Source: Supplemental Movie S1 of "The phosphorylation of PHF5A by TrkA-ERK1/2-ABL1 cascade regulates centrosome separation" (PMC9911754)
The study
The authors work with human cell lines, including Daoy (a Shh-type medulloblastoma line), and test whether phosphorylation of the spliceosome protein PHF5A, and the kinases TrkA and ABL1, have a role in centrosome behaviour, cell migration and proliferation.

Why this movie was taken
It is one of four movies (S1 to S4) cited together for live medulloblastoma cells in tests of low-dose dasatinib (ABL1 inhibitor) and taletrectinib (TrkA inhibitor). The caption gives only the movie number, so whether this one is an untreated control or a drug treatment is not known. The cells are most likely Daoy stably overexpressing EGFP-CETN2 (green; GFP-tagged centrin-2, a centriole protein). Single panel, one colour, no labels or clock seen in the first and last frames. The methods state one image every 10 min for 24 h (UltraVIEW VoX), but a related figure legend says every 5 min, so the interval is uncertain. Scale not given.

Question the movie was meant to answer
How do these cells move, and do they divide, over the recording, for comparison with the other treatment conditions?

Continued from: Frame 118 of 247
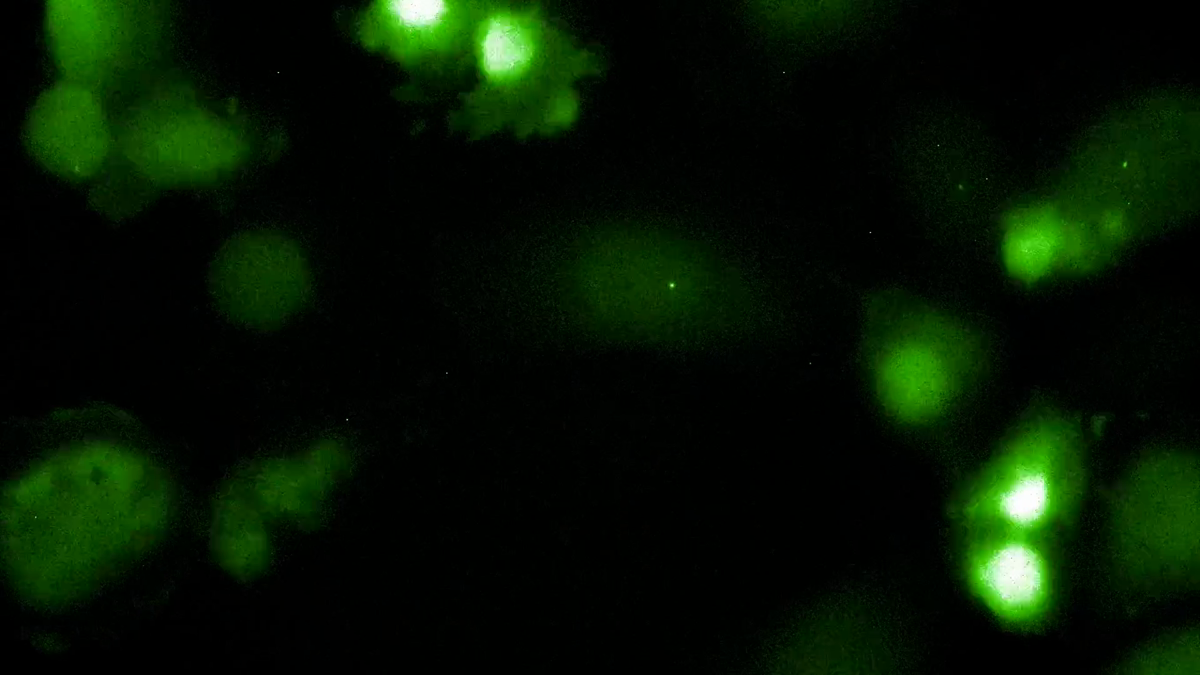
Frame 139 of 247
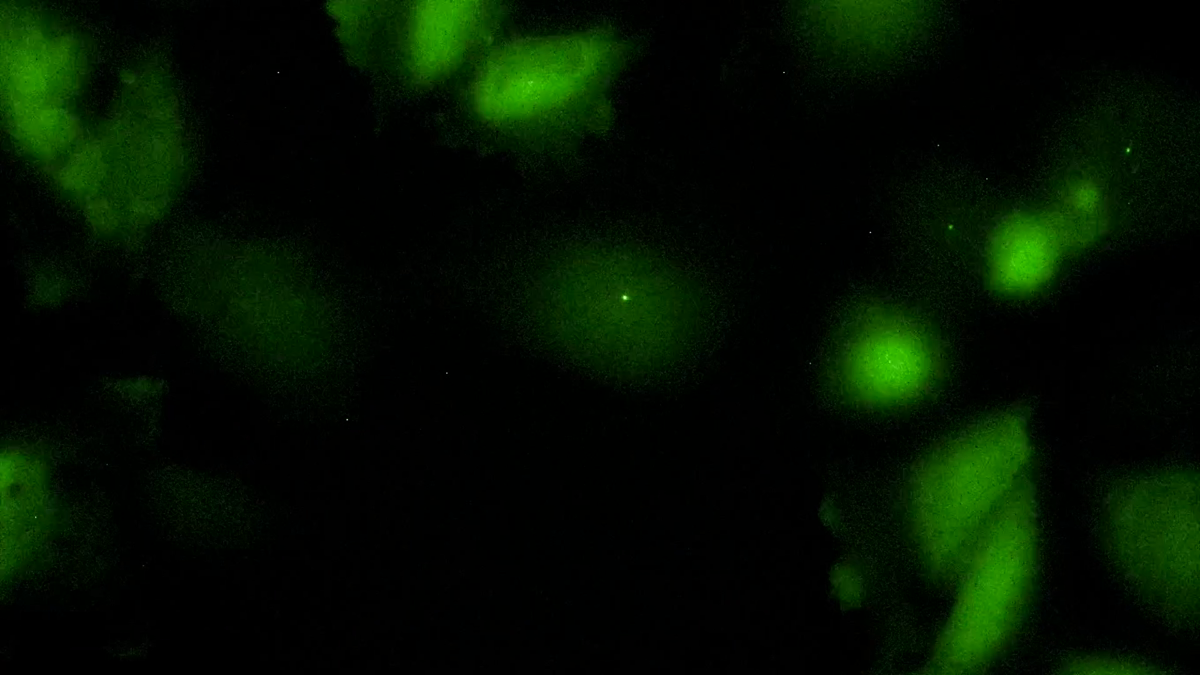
The daughters are returning to interphase shape, which settles the second division reading. The two bodies lose their saturated cores between frames 118 and 121 (15 to 30 minutes), as flattening spreads EGFP-centrin-2 through thinner cytoplasm. A broad, ragged sheet reaches from the upper daughter's side by 129, then largely withdraws, and the sisters lie elongated side by side by 139. This fits restored adhesion with exploratory actin protrusion. The other compact pair also flattens, further arguing against death.

Two more cells probably divide. The small lobed cell narrows to a thin bridge at 119 to 120 and resolves into two unequal bodies by 121, which separate and dim, though fragmentation is possible. The smooth disc stays round until about 126, elongates at 128 and is cleft into two similar bodies by 133, as expected of cytokinesis. These overlap the small cell's larger daughter and all flatten into one broad, dim patch by 139. The round neighbour of the first daughters loses its sphere at 134 to 136 among overlapping bodies, so its fate is unclear.

The crawling cell re-forms a rim at its rear but moves away from it, partly leaving the field and shedding or stranding a thin piece.

Sharp points shift with the central dim cell and another near the bright lobed cell, while other specks stay fixed, supporting centrosomes.

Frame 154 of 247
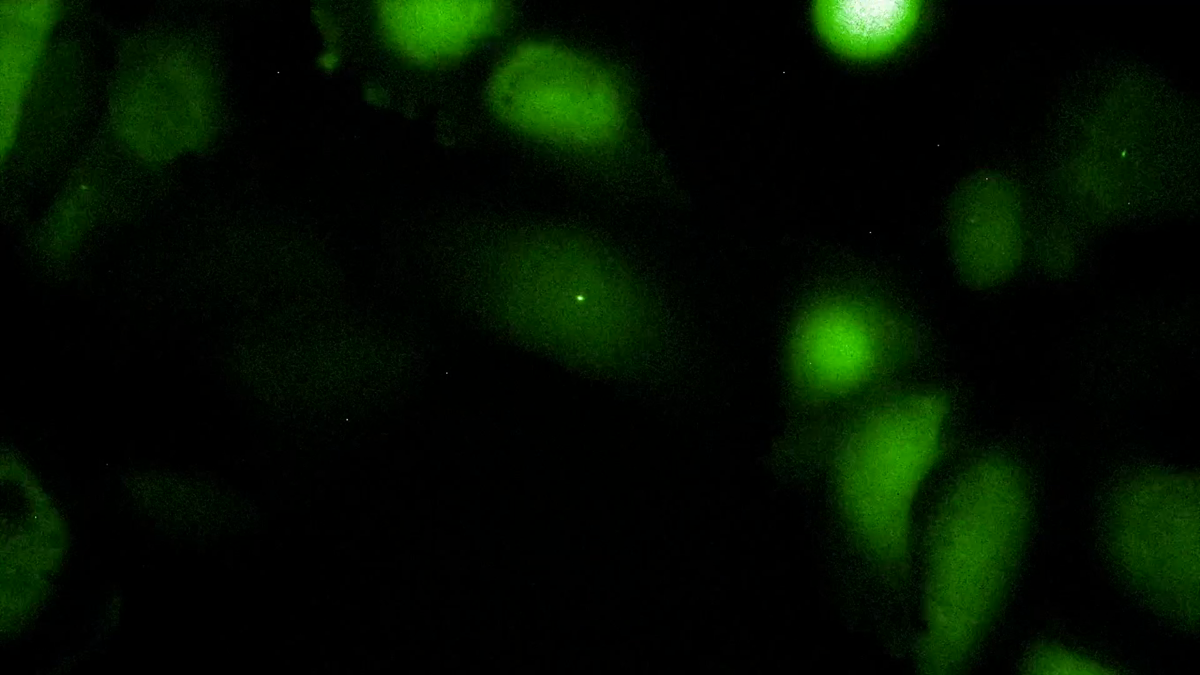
The daughters of the clearest division now move apart as separate interphase cells. A gap opens along their shared border from frame 141 and keeps widening, one sister shifting toward the open space while the other broadens and dims. This fits ordinary re-adhesion and migration after cytokinesis. The blebbed sheet beside the first sister fades by about frame 149.

The bright lobed body thins and dims between frames 141 and 146, which suggests re-spreading more than death. From 148 a smooth disc stands in its place, and it is oval by 154. The disc contains a sharp focus that travelled in with the very dim cell alongside, so that dim cell has probably rounded, perhaps for mitosis, while the lobed cell spreads out beside it; overlap leaves their identities uncertain.

A cell at the field edge, dim and diffuse at frame 139, becomes a smooth, saturated dome by 154. This may be mitotic rounding, but refocusing or detachment could contribute, and no poles are visible.

The merged dim patch resolves into faint separate bodies by 151 to 154, supporting overlap rather than fusion. The central cell's sharp point shifts again with its body. A cell re-entering the field, perhaps the crawling one, contains a growing dark, centrin-excluding void, probably a vacuole.

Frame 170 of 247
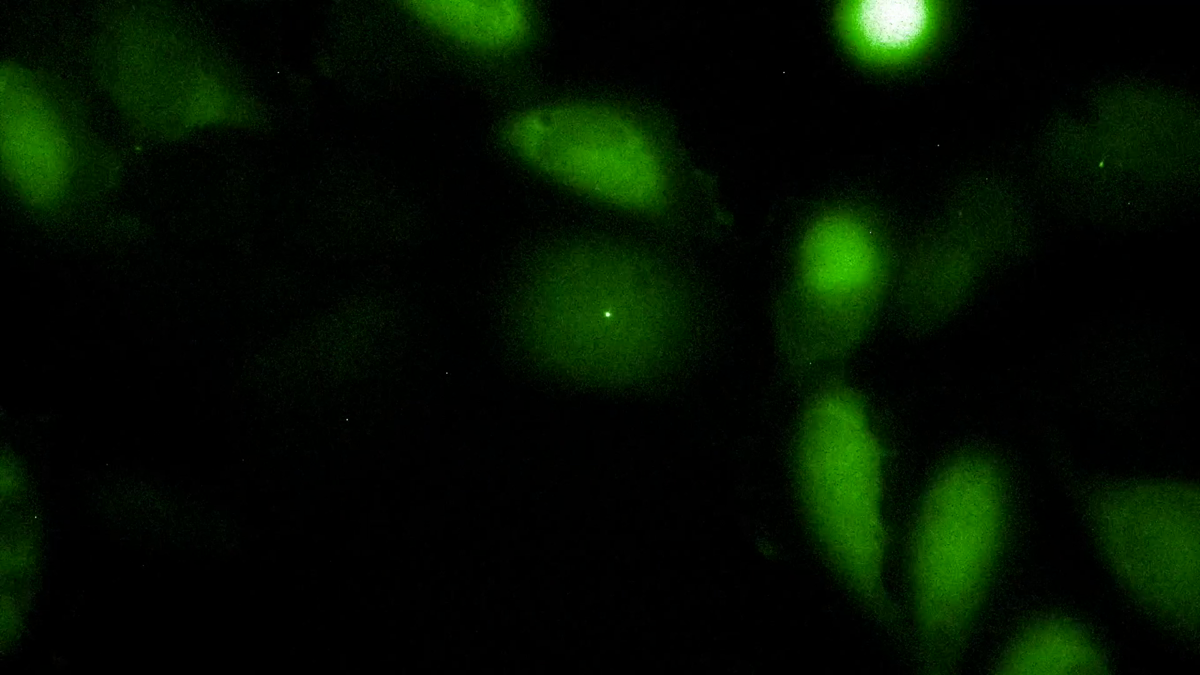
A cell beside the far dim cell probably divides at the start of this interval of 65 to 130 minutes. The smooth, focus-bearing disc, oval at frame 154, pinches at its middle at 155 and is two similar-sized bodies joined by a narrow waist at 156. Both then elongate and flatten into dim, overlapping shapes by 165 to 170. Spindle-driven elongation and an actomyosin ring would explain this; its round phase was short and no poles are resolved, so strong blebbing remains possible.

In the early pair, the bright sphere lies over the middle of its flatter sister until about frame 165 and at one end by 170, with the sister's dimmer cytoplasm stretched behind. The two probably slide over each other as the flat sister crawls, although a nucleus-bearing core shifting within one cell would look similar.

The oval daughter of the lobed pair, with a ragged sheet at one side, shifts that way while its opposite end tapers, as in protrusion-led crawling. The separated sisters narrow and their gap widens.

The saturated dome stays round throughout without a furrow. Prolonged mitosis is possible, but detachment becomes likelier. The central cell broadens around its single sharp focus, which has not separated into two spindle poles.

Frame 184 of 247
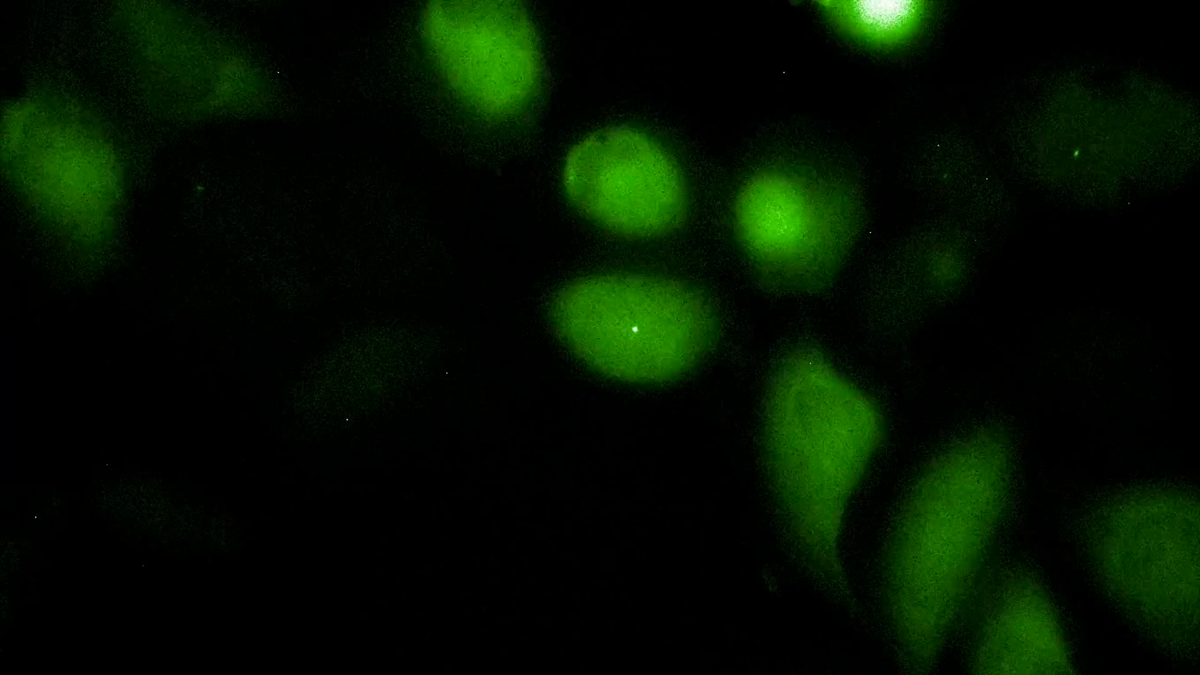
Several cells contract over these 55 to 110 minutes, but none divides. The central cell, broad and dim through about frame 179, becomes a smaller, brighter, sharper-edged oval by 184. Its thickening body would concentrate soluble EGFP-centrin-2, though refocusing may add to the effect. Early mitotic rounding is possible, but its one sharp focus travels with the cell without splitting into two poles, so contraction in interphase is at least as likely unless a second pole lies out of focus.

The oval daughter of the lobed pair loses its ragged sheet and, between frames 182 and 184, draws in its tapered end and rounds up, ending its crawl for now.

The early pair moves toward these two, the bright sphere in front, while the flat sister's cytoplasm narrows to a point against the upper of the separated sisters at 175 to 179. That tail then retracts and the touched tip broadens, as if adhesion between them released under myosin tension; simple touching without adhesion could look similar.

The saturated dome stays round without a furrow as it shifts partly out of the field, and a thin ragged sheet appears beside it by 184. Whether that sheet belongs to it or to a neighbour is unclear, leaving its fate open.

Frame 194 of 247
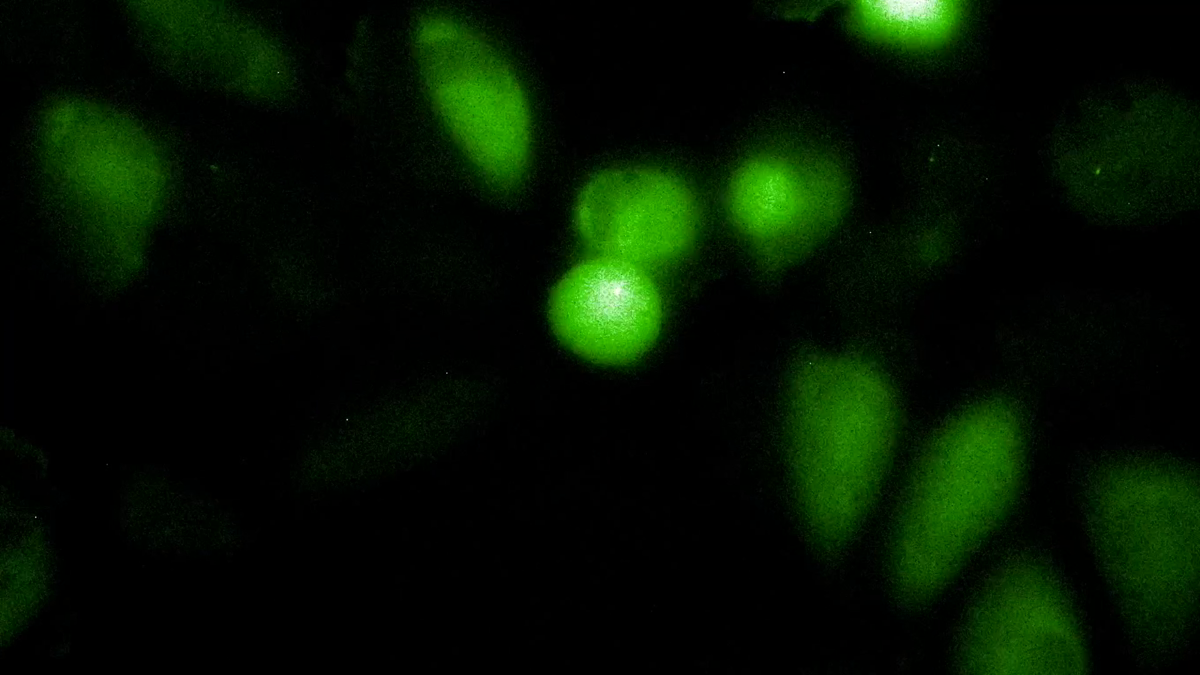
The central cell is now probably entering mitosis, so I no longer rate interphase contraction as equally likely. It shortens from an oval at frame 187, is nearly round by 191, and is a smooth, smaller sphere with a saturated core by 194, about 30 to 60 minutes later. This fits adhesion loss with rising cortical tension and osmotic pressure, which would concentrate EGFP-centrin-2 in a thicker body. Its focus shifts off-centre, lengthens briefly at 188 to 190, as paired centrioles or motion could make it, and is then lost in the glare; a second pole could lie above or below it. Detachment remains possible until it divides.

The oval daughter of the lobed pair briefly broadens and dims, exposing a large, smooth-edged pale compartment. This is most likely its nucleus, since round nuclei are dimmer than the cytoplasm to a similar degree in other recordings of this set; a vacuole is less likely. It and the central cell meet, though touching and overlap look alike here.

The upper of the separated sisters draws in its long tail by 189 and becomes a blunt oval, probably through rear retraction. The far dim cell's focus again travels with its body, supporting a centrosome.

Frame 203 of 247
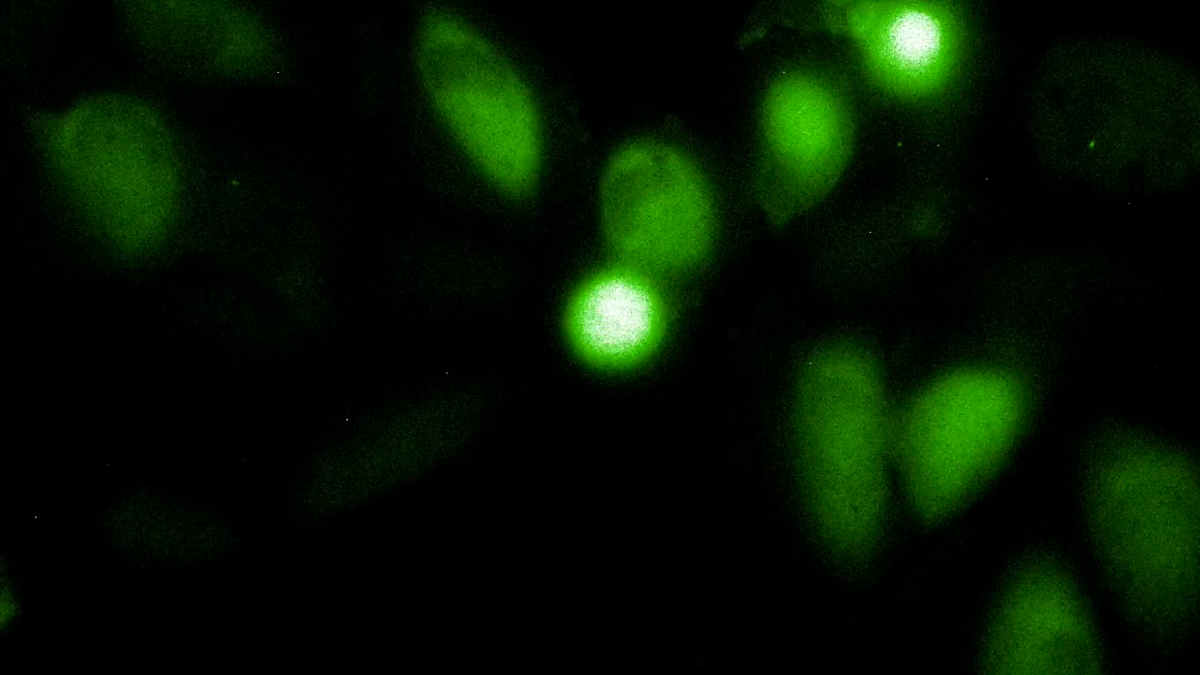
The central cell goes on rounding, which strengthens the case for mitosis, but it has not divided. Its sphere shrinks and its saturated core spreads across most of it by frame 199, as expected if the cell grows taller and concentrates EGFP-centrin-2. Its single focus is then lost in the glare, so spindle poles cannot be judged. It has been round for about 12 frames, similar to the cell that divided at 103, so a delay cannot be inferred.

The early pair turns away from its oval neighbour: the bright sphere moves to the opposite end between frames 197 and 201, while the flat sister's dimmer cytoplasm narrows to a trailing point. The flat sister may be crawling off with the sphere on its back, or the sphere may be sliding over it; contact is too unclear to invoke contact inhibition.

The lower of the separated sisters shortens, broadens and brightens abruptly between frames 197 and 199, then points towards its sister, suggesting myosin-driven retraction. The saturated dome returns further into view, still round and unfurrowed beside the ragged sheet. It has been round for more than 3.5 hours at the shorter interval, far longer than the cells seen to divide, which leaves detachment, arrest or failure to re-spread more likely than normal mitosis.

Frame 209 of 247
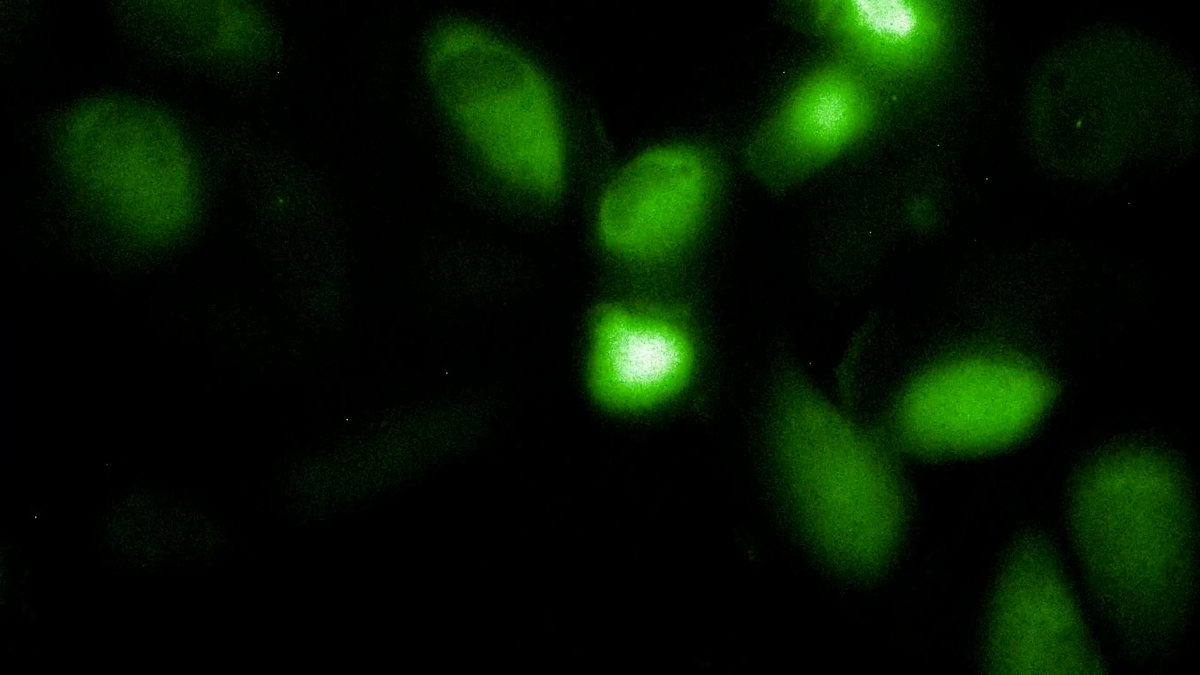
The central cell loses its smooth spherical shape but does not visibly divide, so its mitosis reading remains unproven. It stays round through frame 205, develops a corner by 206 and is nearly square by 209, with one smaller saturated core. Cortical remodelling at mitotic exit could begin this way, and the early pair's mother also turned angular just before it became lobed, but there is no furrow or second body yet. Glare still hides any poles. The oval daughter above it shrinks and slants as the bright bodies part, leaving faint signal between them that may be thin cytoplasm or blur.

The early pair continues away, its sphere in front and the flat sister's cytoplasm lengthening behind and becoming blunt. The dome's core becomes oblong at 209 as it leaves the field, too late to judge division.

The dimmer of the separated sisters draws its upper end into a point between 205 and 206 beside a thin ragged sheet, while the brighter sister swings round, suggesting uneven adhesion release and renewed protrusion.

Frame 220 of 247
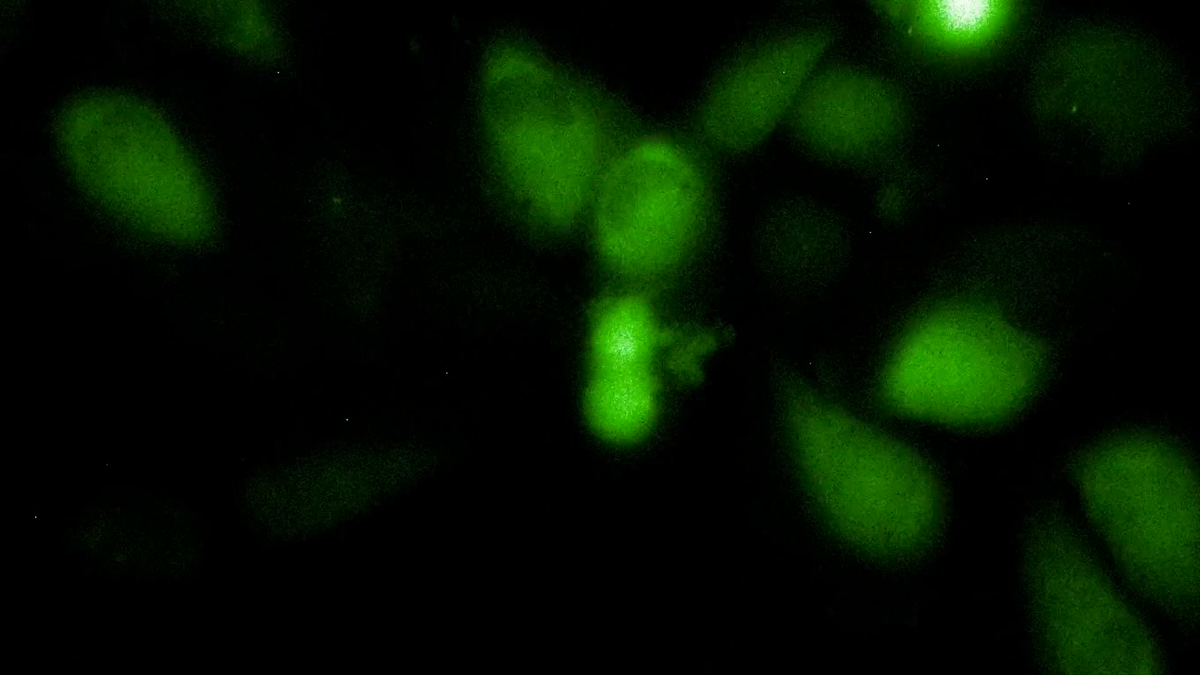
The central cell now appears to divide, which supports its mitosis reading and makes frame 209's angular shape probable early mitotic exit. Its edge becomes notched and ragged at 210 to 211, irregular lobes follow at 213, and two apposed, similar-sized bodies emerge by 215 and persist to 220. An actomyosin ring probably separated them while unstable polar cortex blebbed. A ragged fringe still projects from one side. Fragmentation during death could produce lobes too, but is less likely with two smooth, persistent bodies; their re-spreading would settle it.

The early pair comes apart, confirming that it was two overlapping cells: the sphere slides off its flat, elongated sister between 213 and 218 and at last begins to flatten. No rounding of a whole cell preceded this, so it supports the division near frame 69. If so, one daughter stayed round on its sister for about 10 hours at the shorter interval.

The brighter of the separated sisters broadens and the ragged sheet beside it disappears by 215, consistent with re-spreading. Another oval cell moves against the oval daughter. The dome's core is round again, so its oblong shape was not division.

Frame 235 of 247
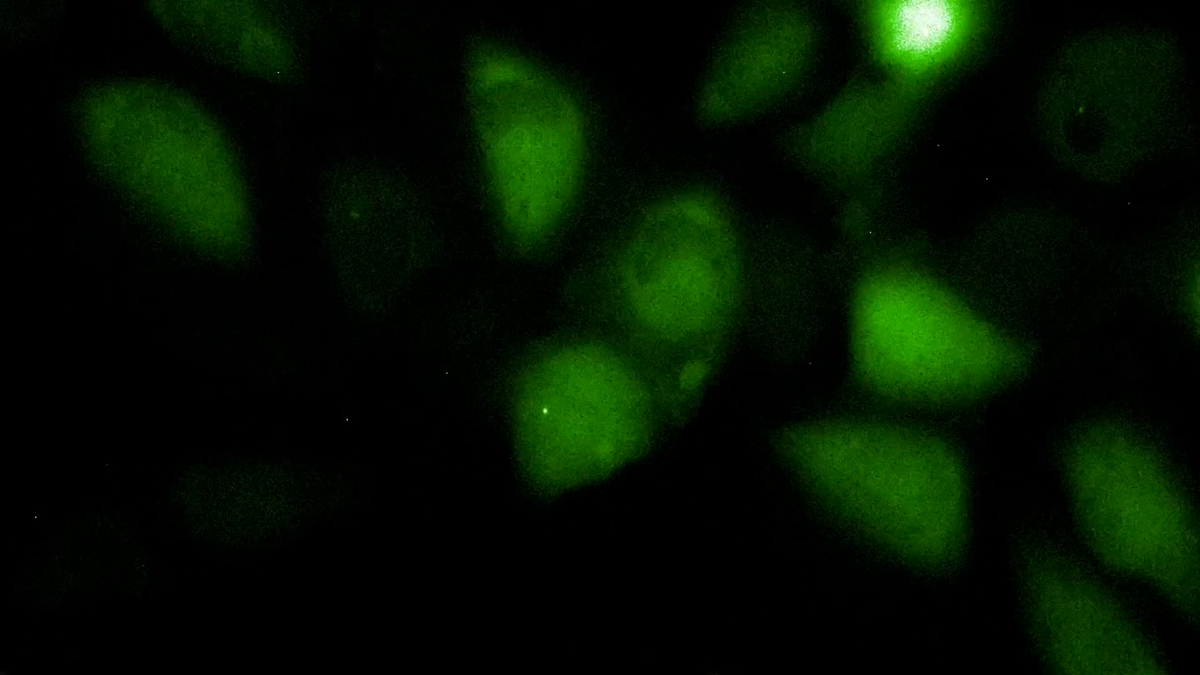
The central cell leaves its rounded state and re-spreads, but two daughters never become distinct, so I no longer consider frame 220's division secure. Its paired bodies become one bright core above a spreading lobe by frames 223 to 225, and between 227 and 230 (15 to 30 minutes) the core disappears, leaving one broad, dim cell. Flattening would dilute EGFP-centrin-2 in this way. Cytokinesis may have failed, with the furrow regressing, or the lobes may have been blebs. Equally, one daughter may have flattened over or beneath the other: a faint sheet, continuous with the central cell's ragged fringe, now surrounds the oval cell above, and other pairs here overlapped after dividing. The sharp focus reappears by 225 and stays single, probably one centrosome; another could be out of focus.

The freed sphere of the early pair completes its re-spreading, broad by 224 and a thin, angular cell by 230, so it was alive despite its long rounding. The oval daughter separates from its neighbour.

At the far dim cell's margin, next to its centrosome, a dark bay present at frame 220 is closed off by about 231 into an enclosed void. Cytoplasm closing round a gap in the spread cell would look like this, so a vacuole is less certain. The brighter of the separated sisters draws out a pointed end as it keeps reshaping.

